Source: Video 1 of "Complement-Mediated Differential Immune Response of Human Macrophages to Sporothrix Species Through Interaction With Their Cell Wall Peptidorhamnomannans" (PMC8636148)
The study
The authors mix human monocyte-derived macrophages with yeast cells of two fungi that cause sporotrichosis, Sporothrix schenckii and Sporothrix brasiliensis, and test how the macrophages respond and what part serum and the fungal cell wall play.

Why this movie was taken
It is part of the basic description of how macrophages and live yeasts behave together. Macrophages carry LysoTracker red DND-99 (red, marks acidic compartments); yeasts were stained with FITC (green) before mixing, 3 yeasts per macrophage. Medium contains 10% whole human serum, 37°C. Spinning disk confocal microscope; single panel, colour over a grey transmitted-light image. By the caption, Video 1 shows S. schenckii and Video 2 S. brasiliensis, but the same caption names only S. brasiliensis when describing the staining, so the species is not fully certain. Images were taken at 1 min intervals, described as up to 30 min; imaging began about 5 min after the start. The file has 60 frames and no readable clock, so exact time per frame is unsure. Scale bar not legible.

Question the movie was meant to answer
What do macrophages and yeasts do when they are put together, and over what time?

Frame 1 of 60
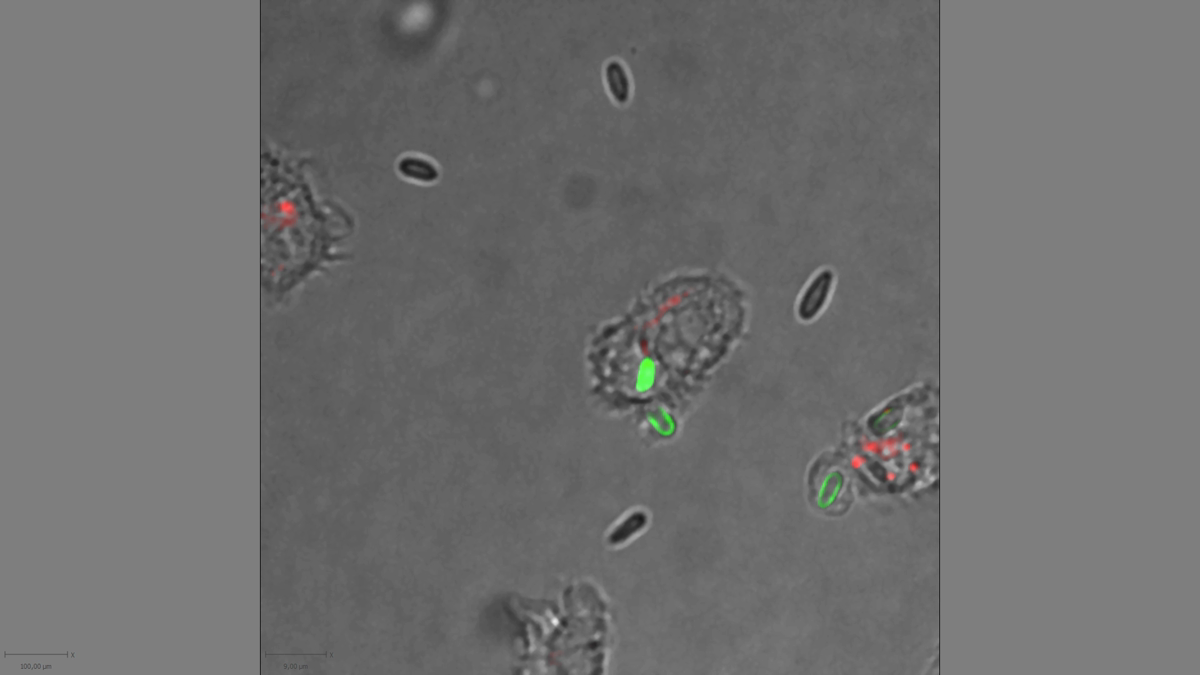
Human macrophages are meeting slender Sporothrix yeasts, about 6–8 µm long, whose walls carry rhamnomannan glycoproteins outside β-glucan (PMC5903669). A human monocytic line appeared to take up S. schenckii yeast cells through complement receptors (PMC8308788); lectin receptors bind such sugars in other fungi. Actin then pushes membrane around the particle, the phagosome seals, and lysosomes fuse with it and acidify it. FITC follows the yeasts and LysoTracker the acidic compartments, so the movie can show how fast contact, engulfment and acidification follow one another.

Uptake is already under way, as expected after about 5 min together. The central macrophage appears to hold one yeast inside its body, while a second sits at its margin, probably being engulfed. The macrophage at the right edge has wrapped a rim-labelled yeast in a bulge of membrane, and elongated, faintly labelled bodies deeper inside are probably earlier catches. Lysosomes cluster in that cell between the two; in the central cell they form a strand beside the probable nucleus, leading to the yeast, but no acidic ring surrounds any yeast yet.

Rim staining fits FITC bound to the wall; the solidly filled yeast may be dead or permeable. Several free yeasts show no FITC, because staining is uneven or because they lie outside the thin optical section. Faint FITC inside a macrophage could therefore mean poor labelling, focus, or quenching by acid.

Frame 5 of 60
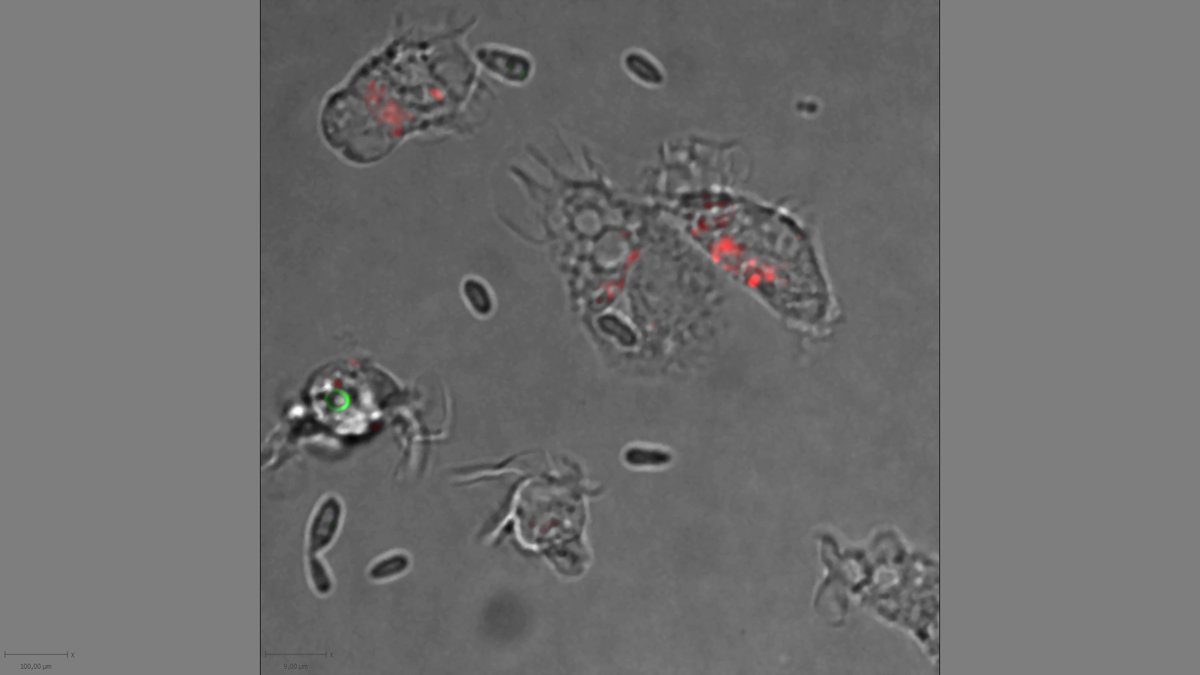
The macrophages are finishing uptake and hunting for more yeasts, and each catch takes only about a frame or two. The central macrophage has drawn its marginal yeast fully inside, and that yeast lost its FITC as it entered. The brightly filled yeast beside it later faded within one frame, leaving small spots where FITC and LysoTracker overlap. FITC dims in acid, so phagosome acidification would fit. However, no acidic ring surrounds the remaining visible yeast, so movement out of the confocal plane is also possible.

The neighbouring macrophage already brings lysosomes to its cargo: at frame 2 LysoTracker cupped one end of a faintly FITC-labelled older catch and overlapped it, the earliest sign of delivery here. It pulled in its bulged yeast, touched an unlabelled free yeast and probably captured it, then crawled up against the central cell. Large round vacuoles have appeared in the central cell, beside broad ruffles, so they are probably macropinosomes.

Another macrophage has crawled in and now touches a yeast with its ruffled front, while free yeasts merely drift and tumble: the macrophages do the searching.

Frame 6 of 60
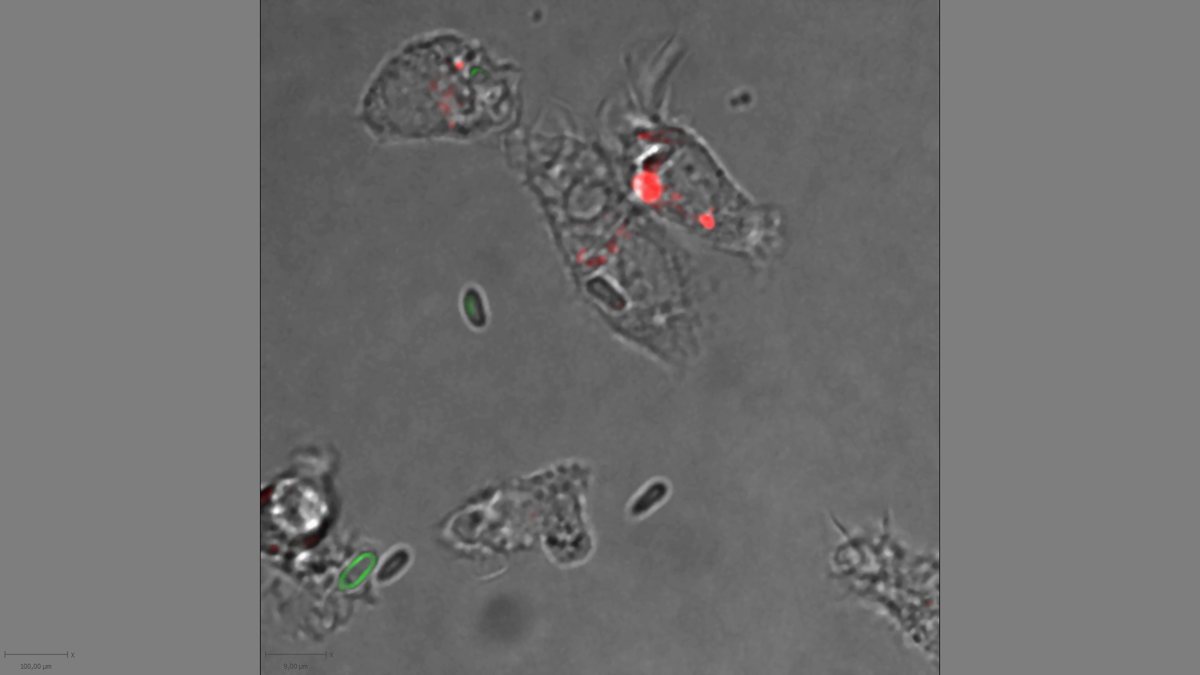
The macrophage that was touching a yeast with its ruffled front has now taken it up, within a single frame interval. The yeast is gone from outside, a curved FITC-labelled rim lies inside the cell beside a LysoTracker spot, and the ruffles have drawn in. The rim still fluoresces, so this new phagosome is probably not yet strongly acidic.

In the macrophage beside the central cell, acidic compartments have merged or packed into one large, bright, rounded body and a smaller one. LysoTracker also streaks along narrow, elongated, yeast-like bodies at this cell's leading margin, which fits lysosomes reaching yeasts it caught earlier. The free yeast near its ruffles is gone and may have been caught.

The central cell's lysosomes now lie close to its yeast, still without an acidic ring. A free yeast has just gained FITC signal, so focus or orientation alone can switch this label on or off, and its loss inside a cell need not mean acid.

The lower-left macrophage has advanced onto the yeasts beside it.

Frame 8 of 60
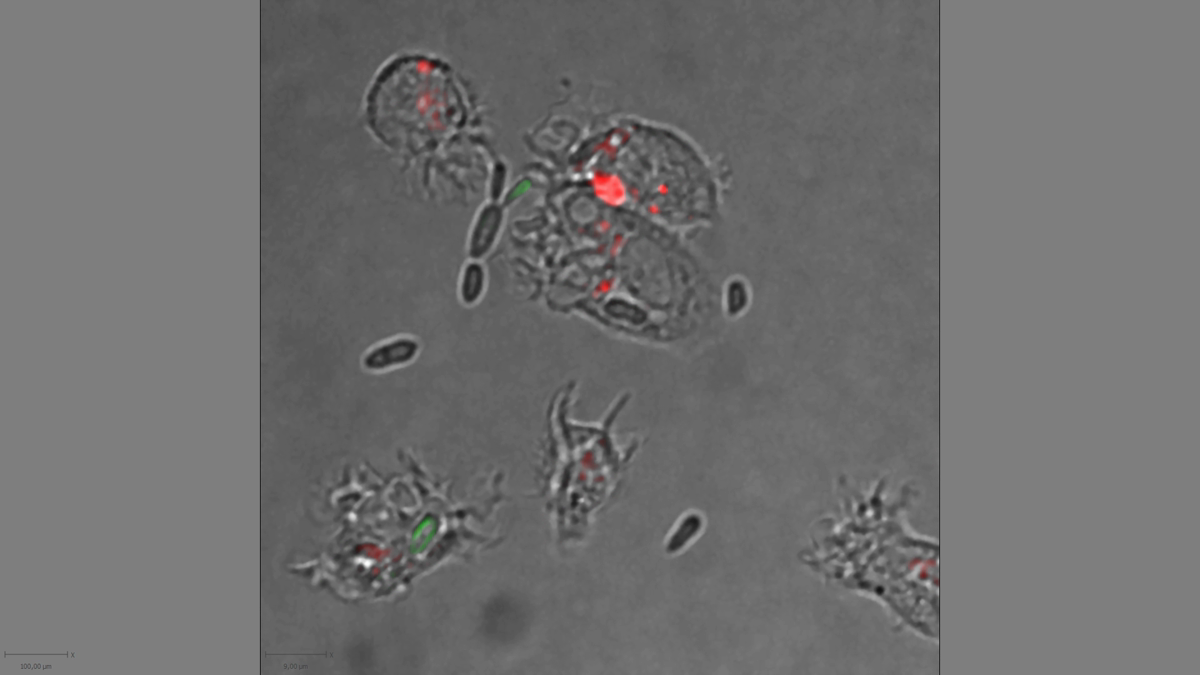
The macrophages have turned toward a new target. A chain of joined yeasts, with one FITC-labelled cell on a side branch, has settled between two of them, and both now meet it with ruffles and thin protrusions. The upper-left macrophage has rounded up and sent a ruffled front toward the chain, while the central pair grips the labelled cell from the other side. This fits local actin assembly, probably triggered by receptors binding wall sugars or serum complement. A linked chain is a larger target than a single yeast, so neither macrophage has enclosed it.

Meanwhile, the lower-left macrophage has spread over its labelled yeast, which now appears to lie inside, with an unlabelled neighbour probably taken in too. FITC still outlines that yeast, and no acidic ring surrounds it. The upper-left macrophage's earlier FITC rim has faded, through acid quenching or focus.

The large acidic body beside the central cell has lasted three frames, and at frame 7 LysoTracker also outlined elongated, yeast-like bodies next to it: the best sign so far of acidifying phagosomes. The central cell's yeast remains without an acidic ring, although LysoTracker-positive compartments lie close by: delivery lags well behind uptake in this cell.

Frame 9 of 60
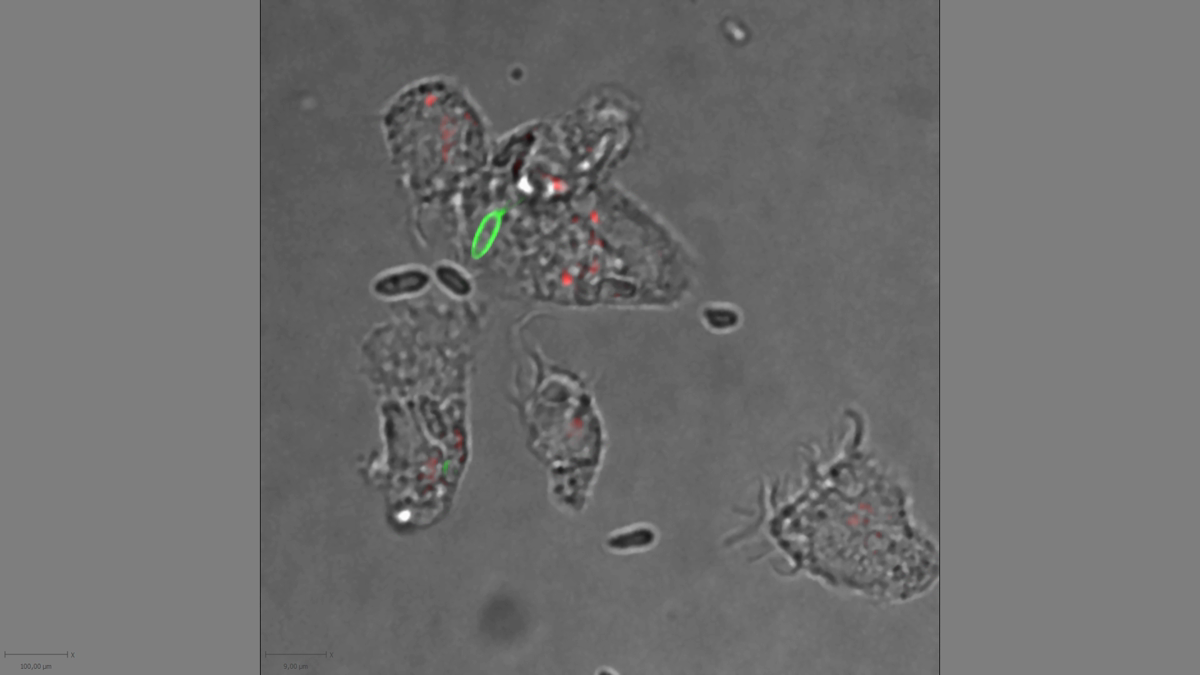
The macrophages are now converging on the yeast chain from three sides. The upper-left macrophage has stretched down against the central pair, and a strongly rim-labelled yeast lies between them. The yeast tapers into a faint FITC strand pointing into the pair, perhaps a bud neck already gripped there. Two unlabelled yeasts lie just beyond, so the chain has probably been pulled apart or turned; which cell is which is uncertain after so large a move.

The lower-left macrophage has polarised within one interval, sending a broad, granular front up to those two yeasts, while several elongated bodies, probably ingested yeasts, stay in its rear. Its catches evidently do not stop it hunting. Only a small FITC spot remains inside it, through quenching, turning or loss of focus.

The large acidic body has shrunk to a small LysoTracker patch as its macrophage, the upper member of the central pair, reshaped; it may have dispersed or left the focal plane. The central cell's yeast still lacks an acidic ring.

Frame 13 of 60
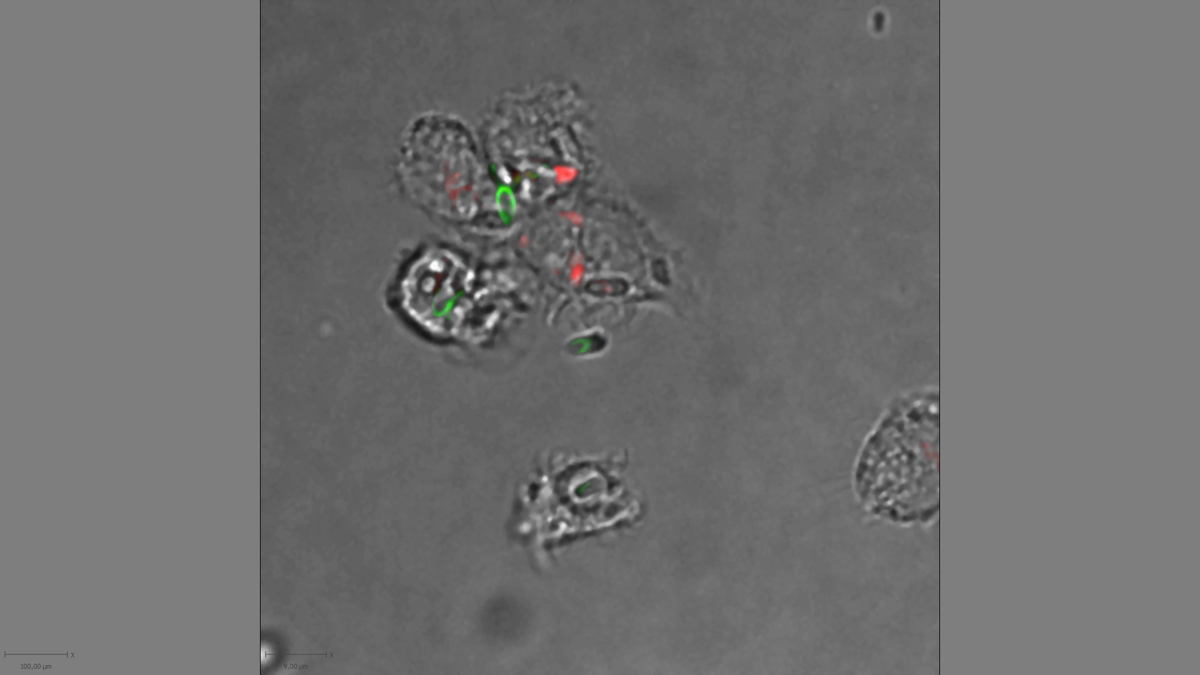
The macrophages turn contact into uptake within about two frame intervals, and three do so here. The small macrophage below the cluster touched a free yeast, wrapped it with its ruffled edge, then rounded up around it; faint FITC remains inside. The central cell met a FITC-labelled yeast at its tip and held it inside one frame later, its FITC no longer visible. It now extends protrusions toward another labelled yeast.

The lower-left macrophage engulfed at least one of the unlabelled pair, then contracted into a compact, refractile, vacuolated cell against the cluster. Actomyosin contraction around its load is likely, though early damage cannot be excluded.

Acidification is starting in the upper-left macrophage: from frame 12 LysoTracker curves around much of a rounded, probably yeast-containing vacuole, some six frames after its visible catch, although the two may not be the same yeast.

Two labelled yeasts joined by a narrow neck, probably mother and bud, stay wedged between the upper-left and upper macrophages. In the upper one, the large LysoTracker body vanished and returned, so focus probably explains its earlier shrinkage. A strand where both labels overlap now links it to the pair, suggesting lysosome delivery, but not proving fusion. The central cell's older yeast shows LysoTracker specks without a ring.

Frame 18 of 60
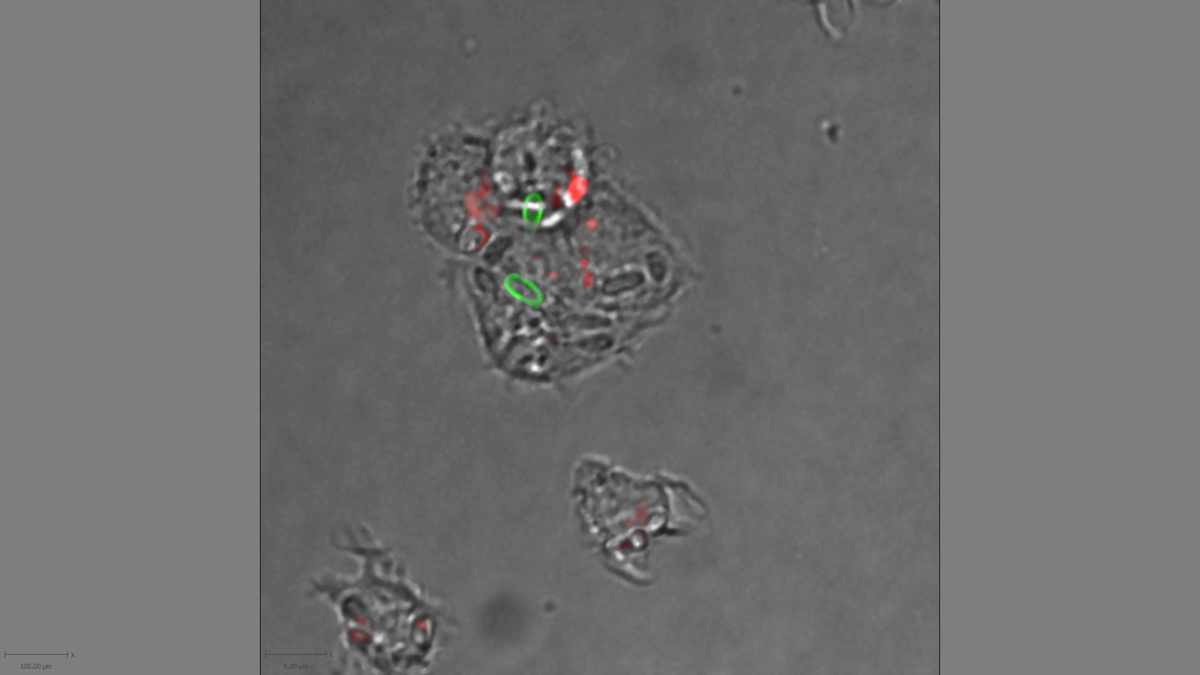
Lysosomes have closed around some engulfed yeasts. The upper-left macrophage's LysoTracker arc became a nearly complete ring around its rounded, probably yeast-containing vacuole by frames 14–16 and recurs since: the clearest sign yet of phagosome acidification. In the upper macrophage, one labelled body moved against the large acidic body, overlapped LysoTracker for about three frames, then lost its FITC by frame 17, as acid quenching would predict, though turning is possible. The small macrophage showed no LysoTracker around its yeast at first; it captured a free yeast within about one interval, and LysoTracker now lies against its yeast-like bodies. A newcomer engulfed a labelled yeast just as quickly and carries acidic patches beside its older catches.

The lower-left macrophage has relaxed from its compact state and spread flat against the central cell, packed with yeasts, which argues against early damage. The free labelled yeast was taken in where these two cells meet, so its captor is unclear.

Acidification remains uneven. In the lower-left macrophage LysoTracker briefly rimmed a small dark body at frame 17, while a yeast labelled inside it since before frame 13 keeps a bright FITC rim without a ring. That phagosome is not new, so it is probably maturing slowly; cargo within one macrophage need not mature in step.

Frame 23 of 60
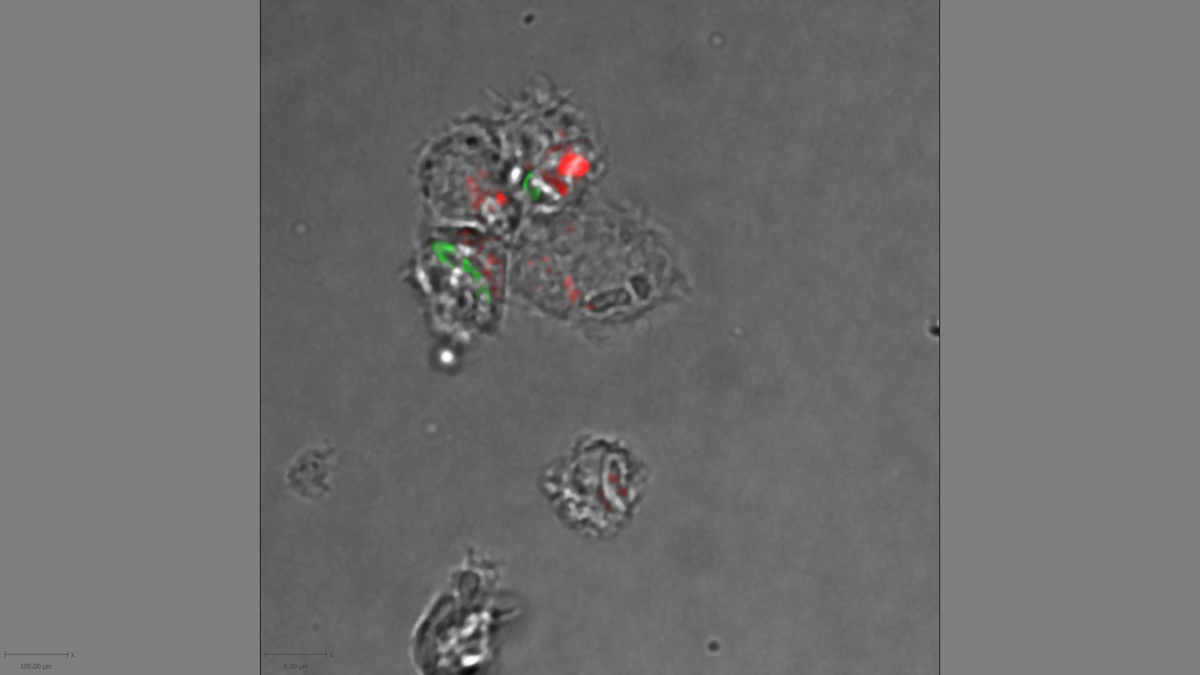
The macrophages have shifted from capturing yeasts to handling them, and no clear new uptake occurs in this interval; no free yeast is left in the field to take. The loaded lower-left macrophage contracted, spread a thin ruffled lamella and pulled away from the central cell, fanning several elongated yeasts apart as it flattened. It has now contracted again, drawn out toward a small refractile body that it has carried at its edge, on and off, since about frame 10. Rapid alternation of actin-driven spreading and actomyosin contraction probably explains this, and the cell respread readily, so serious damage is unlikely.

The FITC label in this cell resolves, at frame 20 and again now, into two bodies lying end to end. They may be mother and bud, or two separate catches, perhaps including the labelled yeast whose captor was unclear. LysoTracker has strengthened along the cell's inner side, yet no ring encloses them.

Below the cluster, the small macrophage has drawn in its ruffles and rounded up, and LysoTracker now lies over an elongated, yeast-like body: probable phagosome acidification. The upper-left cell's ring has become patchy, while the central cell's two yeasts remain intact in outline, with only a LysoTracker speck at one end.

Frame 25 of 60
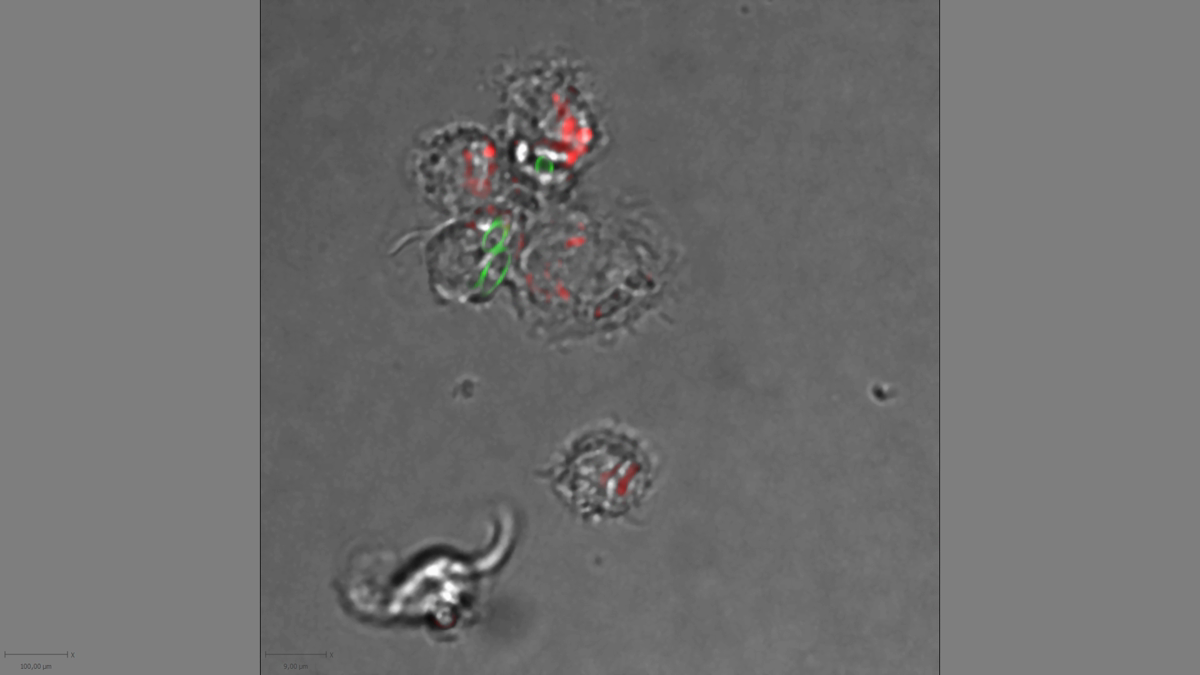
The macrophages are holding their catches while acidification proceeds unevenly, and again no clear uptake occurs. In the upper-left macrophage, LysoTracker now lines both long sides of an elongated, yeast-like body, strengthening the case for an acidified phagosome. The small macrophage below the cluster also keeps LysoTracker along its elongated cargo.

The lower-left macrophage rounded back against the central cell within one interval, turning its cargo. Its two labelled yeasts now show as separate, sharp FITC outlines of similar size, touching end to end: a mother and grown daughter still attached, or two catches packed together. Their walls stay bright, with LysoTracker mainly near one end, so acidification still lags there. The refractile body at this cell's tip detached and was left behind; it was a shed bleb or merely an adhering particle.

The upper macrophage's large acidic body has spread into several lobes, so it is probably clustered lysosomes rather than one compartment. The macrophage nearest the bottom rounded up, then threw out a long curved protrusion and a thin lamella, probably by actin remodelling.

